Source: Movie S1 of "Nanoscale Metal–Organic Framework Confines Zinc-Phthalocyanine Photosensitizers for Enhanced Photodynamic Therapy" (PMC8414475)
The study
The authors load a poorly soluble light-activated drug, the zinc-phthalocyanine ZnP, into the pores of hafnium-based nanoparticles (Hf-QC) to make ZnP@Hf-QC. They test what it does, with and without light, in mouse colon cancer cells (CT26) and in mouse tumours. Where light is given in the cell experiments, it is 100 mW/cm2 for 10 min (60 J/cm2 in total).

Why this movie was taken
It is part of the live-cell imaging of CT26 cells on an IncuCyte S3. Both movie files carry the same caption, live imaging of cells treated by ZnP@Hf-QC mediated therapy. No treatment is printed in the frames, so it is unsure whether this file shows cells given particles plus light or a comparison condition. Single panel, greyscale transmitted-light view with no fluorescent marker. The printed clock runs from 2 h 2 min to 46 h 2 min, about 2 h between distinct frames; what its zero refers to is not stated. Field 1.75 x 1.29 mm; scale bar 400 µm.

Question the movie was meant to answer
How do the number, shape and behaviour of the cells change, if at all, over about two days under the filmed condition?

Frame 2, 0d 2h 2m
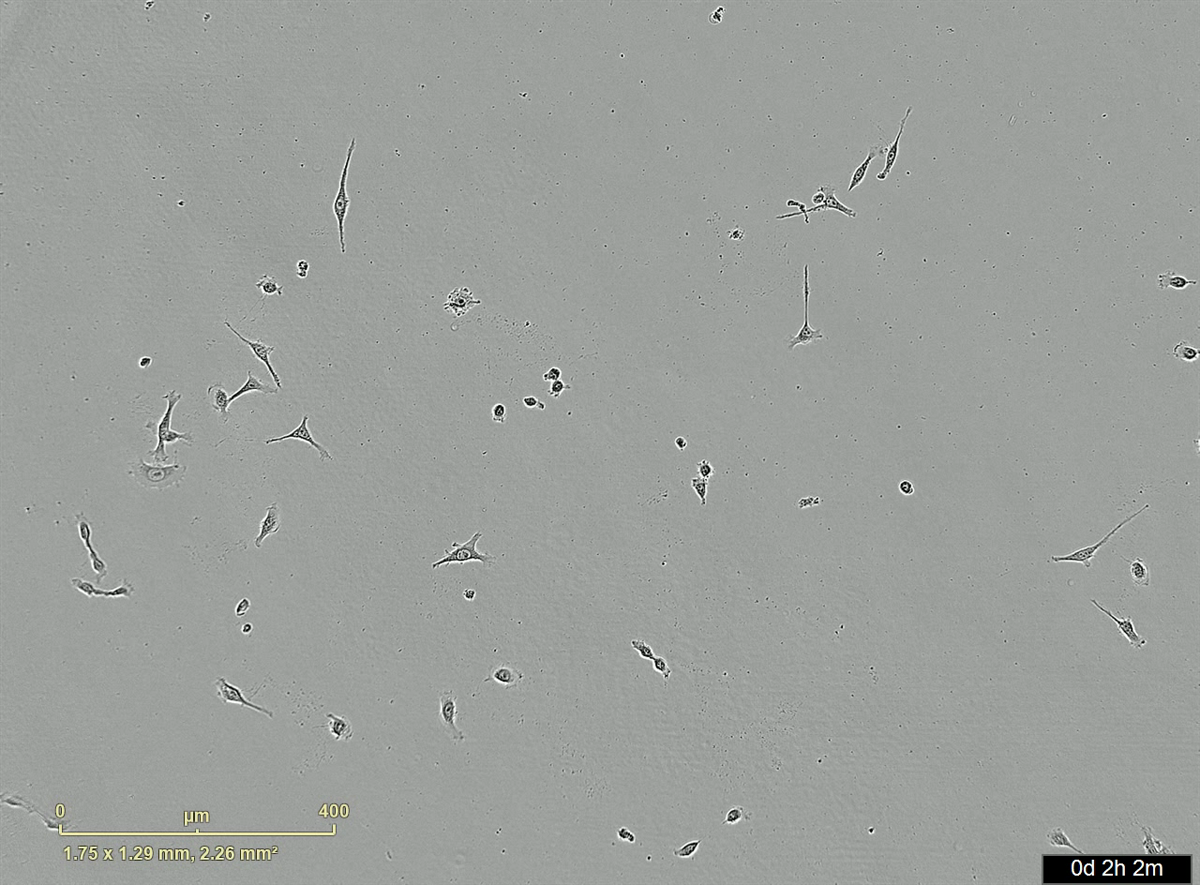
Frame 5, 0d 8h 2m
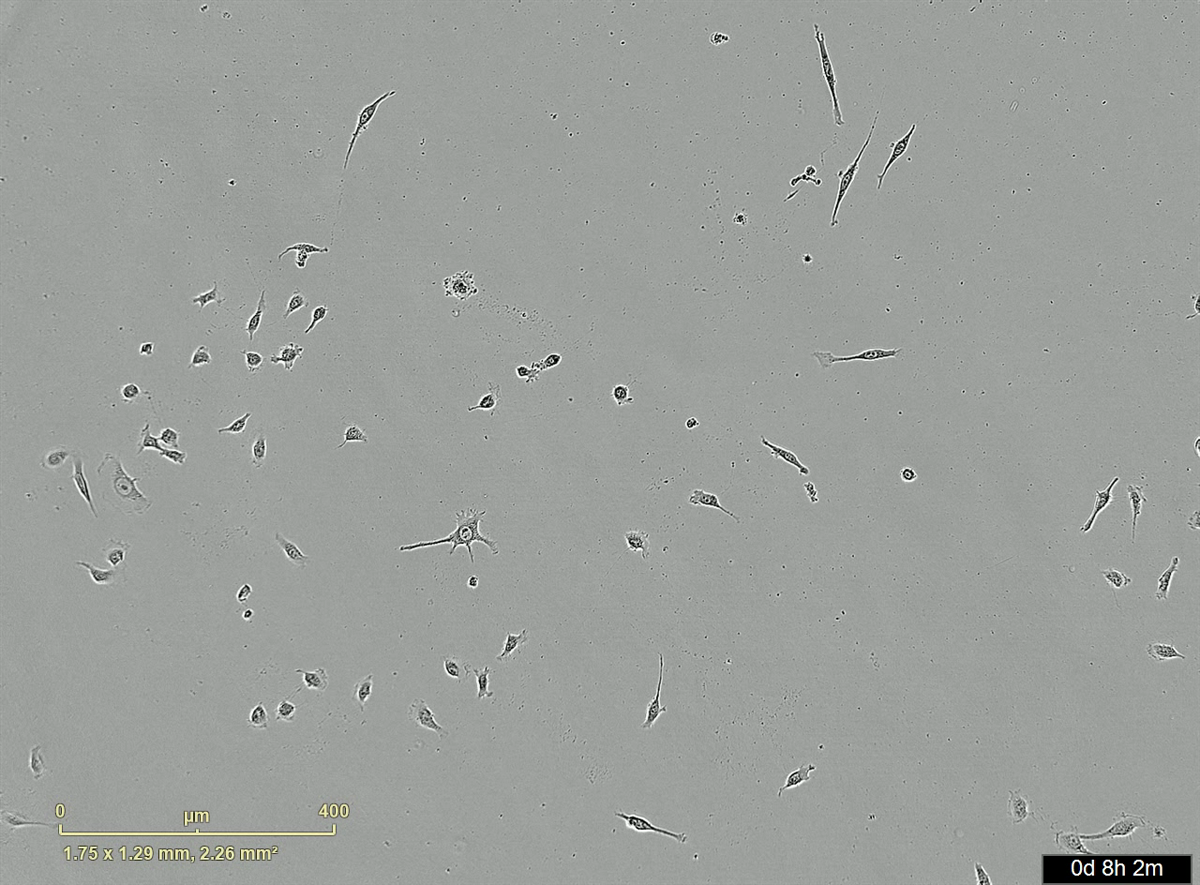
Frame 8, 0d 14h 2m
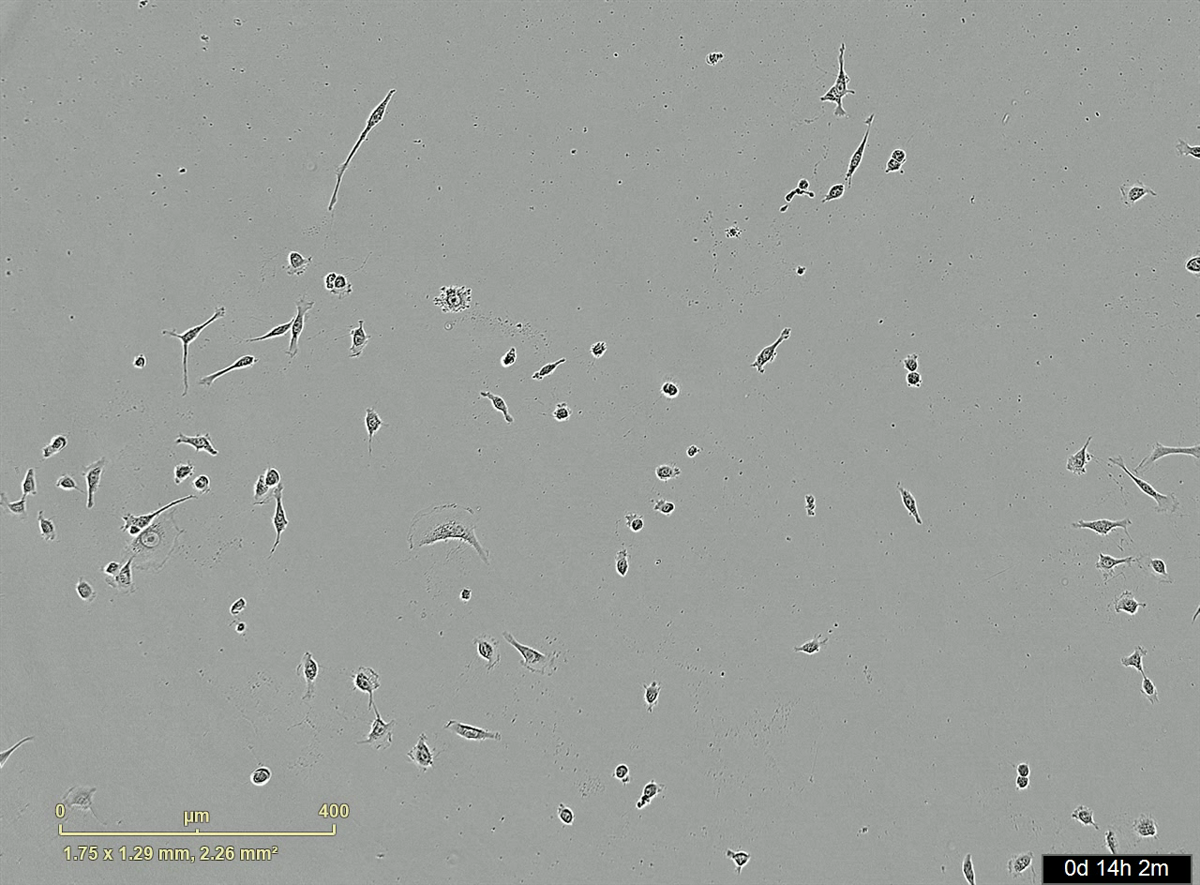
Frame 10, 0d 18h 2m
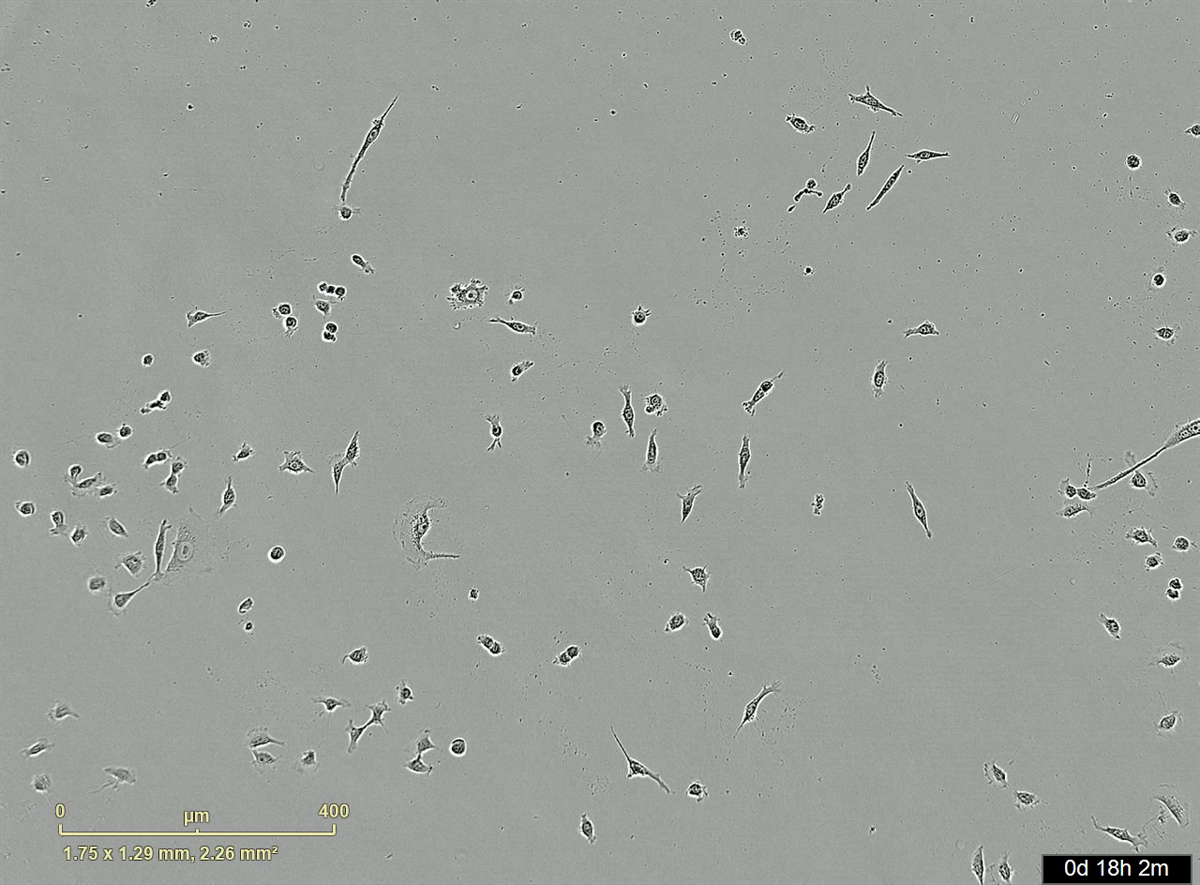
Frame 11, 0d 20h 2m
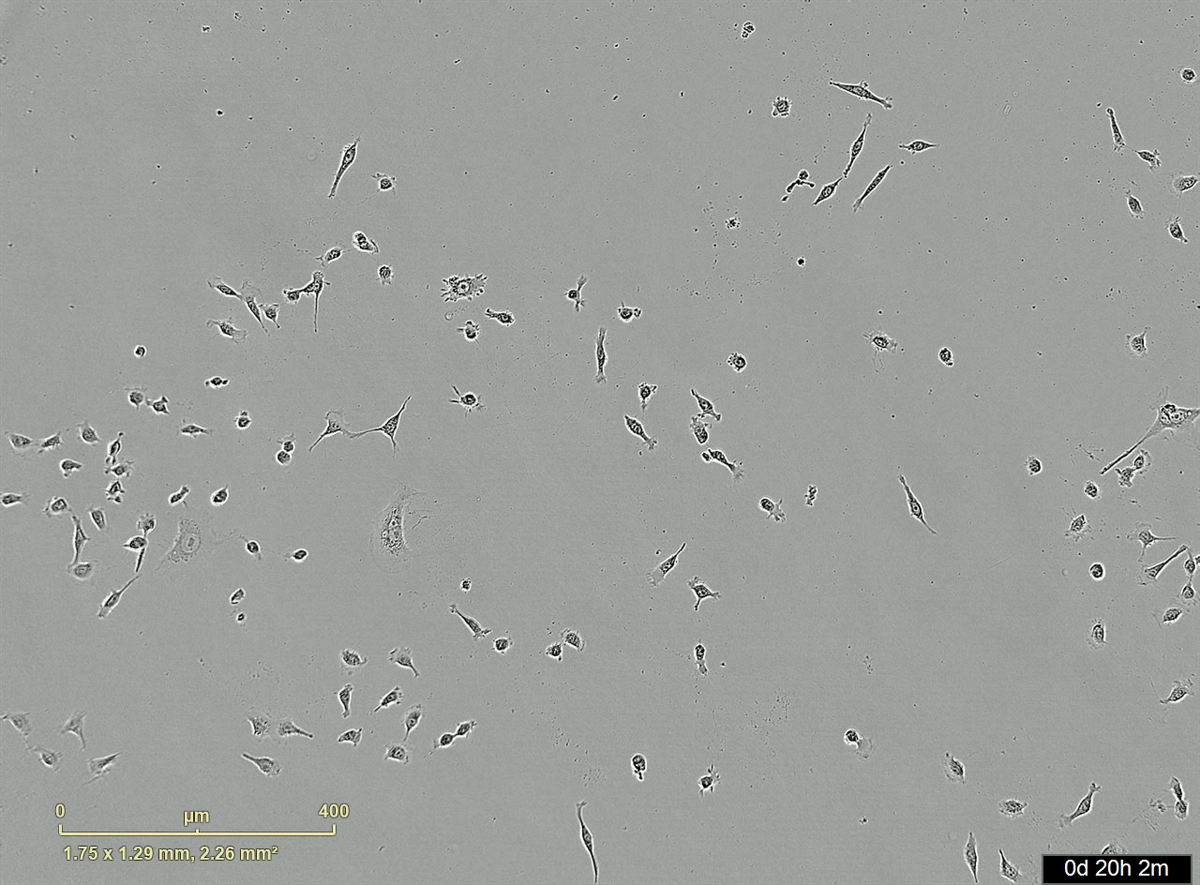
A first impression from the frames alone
An already large, mononucleate cell rounds up, respreads undivided, appears multinucleate, then collapses about 18 h later. Seen: one clear nucleus with several arms to 8 h, a smooth sphere larger than neighbouring mitotic spheres at 10 h, respreading as one body from 12 h, several nucleus-like bodies in a crescent at 24 h, and a granular cluster at 28 h. Known: cancer cells that leave mitosis without dividing may die, become senescent or keep cycling. Inference: mitotic slippage or failed cytokinesis followed by delayed death. Its size before rounding suggests it may already have been polyploid, so this may not have been its first failed division. A single case with 2 h sampling cannot separate failed mitosis from simple detachment and re-adhesion.

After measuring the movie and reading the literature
One giant control cell rounds, respreads undivided, dies
In the drug-free control film, one unusually large mouse colon cancer cell rounded up as if to divide, flattened again as a single cell with what look like several nuclei, and broke into fragments 16-18 hours later; this is most likely a rare, already known kind of spontaneous division failure, but no chromosome marker was used to prove it.

What could not be tested comes first: there is no chromosome, DNA or caspase marker, sampling is 2 h, and the whole sequence was seen in one cell. Mitosis, multinuclearity and apoptosis are therefore readings of shape.

The sequence itself is real. A well-spread CT26 cell with one nucleus until 8 h became a smooth sphere on the same spot at 10 h and flattened again as one body by 12-14 h. From about 18 h it was a crescent with several nucleus-like bodies; it was intact at 26 h and a blebbed cluster at 28 h, which did not respread. Death came 16-18 h after the sphere was seen.

The sphere was exceptional: 26.6 um, the largest of 55 round cells, the next being 20.6 um. Of 14 ordinary spheres chosen by a stricter filter, 5 clearly became two cells in the next frame. The other 9 could not be assigned, and one of them may have stayed single, so rounding alone does not prove mitosis. The giant gave one body with its spread area restored, and a wide crop shows no second daughter and no cell close enough to fuse.

The best reading, at about three in four, is an abortive mitosis of a cell that was probably polyploid already. More than two bodies lean towards a failed multipolar division or micronucleation after slippage, but counting nuclei by algorithm failed. Detachment and re-adhesion, perhaps with vacuolation, is the main rival. That the failed division caused the death is not shown.

The condition is now settled. Enlarged, the PBS(+) row of Fig S25 is this very field, and the crescent-shaped giant is in its 24 h tile, unremarked. The particles are thus excluded as the cause; light alone is not, as no unlit film exists. The treated film shows no such case, a weak negative because few cells there divide. Three other large cells in the control field did not share this fate: two neither rounded nor died, and one with several apparent nuclei survived to the end.

The paper uses the films only for growth inhibition. Spontaneous division failure in undrugged cancer lines, with death of a minority, is already counted in PMC6721694; PMC2669054 filmed division without cytokinesis, and PMC10614354 describes spontaneous death of polyploid cells. PMC3208627 reports that tetraploid cells seldom die, so this fate should not be generalised. What is left is one well-seen CT26 example of a known event.

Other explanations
1. Detachment and re-adhesion without mitosis (about 0.15). For: no chromosome marker; 9 of 14 ordinary spheres could not be shown to divide and one may have respread single. Against: same spot, and one nucleus before but several nucleus-like bodies after.
2. The bodies are vacuoles or swollen organelles and rounding began a slow death (about 0.1, overlapping with 1). For: granular frames 8-9, unstable ring sizes. Against: nucleolus-like centres, similar bodies over frames 11-13, wide spreading for over 12 h.
3. Two daughters, one lost between frames (about 0.05). Against: no second daughter in the wide crop, footprint back to its former size.
4. Fusion or engulfment (about 0.03). Against: no cell within reach in frames 6-7.
5. Identity swap (about 0.02). Against: static debris and isolation.
6. Photodynamic injury by the particles (below 0.01). Against: the field is the PBS(+) row of Fig S25.

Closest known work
Nearest: PMC6721694 (opened by passages). Unheated MGC-803 and MCF-7 controls: 99.3% and 98.2% of mitotic cells divided normally, spontaneous cytokinesis failure about 0.3-0.4%; of the resulting polyploid cells 0% and 20.8% became apoptotic, and 9.1% and 0% after spontaneous slippage. Same: undrugged failed division, with death in some. Differs: human lines, counted. What is left as new here is only one CT26 example, starting from an already giant cell.
PMC2669054 (opened by passages): myxofibrosarcoma lines, 15 min time-lapse, most multinucleated cells arose by division without cytokinesis. Same route; no delayed death in the passages read.
PMC10614354 (opened by passages): NIH/3T3-derived polyploid cells, spontaneous death especially of intermediate-sized ones. Same outcome; static methods.
PMC3208627 (opened by passages): most tetraploid cells re-enter mitosis, often multipolar, and few die; supports a multipolar attempt but speaks against death as the usual fate.
PMC9957731 (opened by passages): endomitosis and multipolar restitution in giant cancer cells in organoids; death not seen in the passages read.
PMC5520019 (abstract opening only): drug-induced cytokinesis failure, multinucleation and death.
CT26-specific searches found nothing on spontaneous division failure in CT26; this is limited to titles and abstracts in open PMC.

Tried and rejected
Automated nuclear sizing and counting by bright-rim fit: 11.7 to 24.8 um for the same nucleus, not used. Loose sphere filter includes new daughters and static cells; a strict set of 15 was used for fates, and 9 of its 14 ordinary spheres remained unassigned. Beaded cell and flat cell at left followed as comparisons: both last to the end of the film or near it, neither rounds nor dies. Treated-movie search gave mainly static or dead round cells. A first control script returned nothing and was rerun.

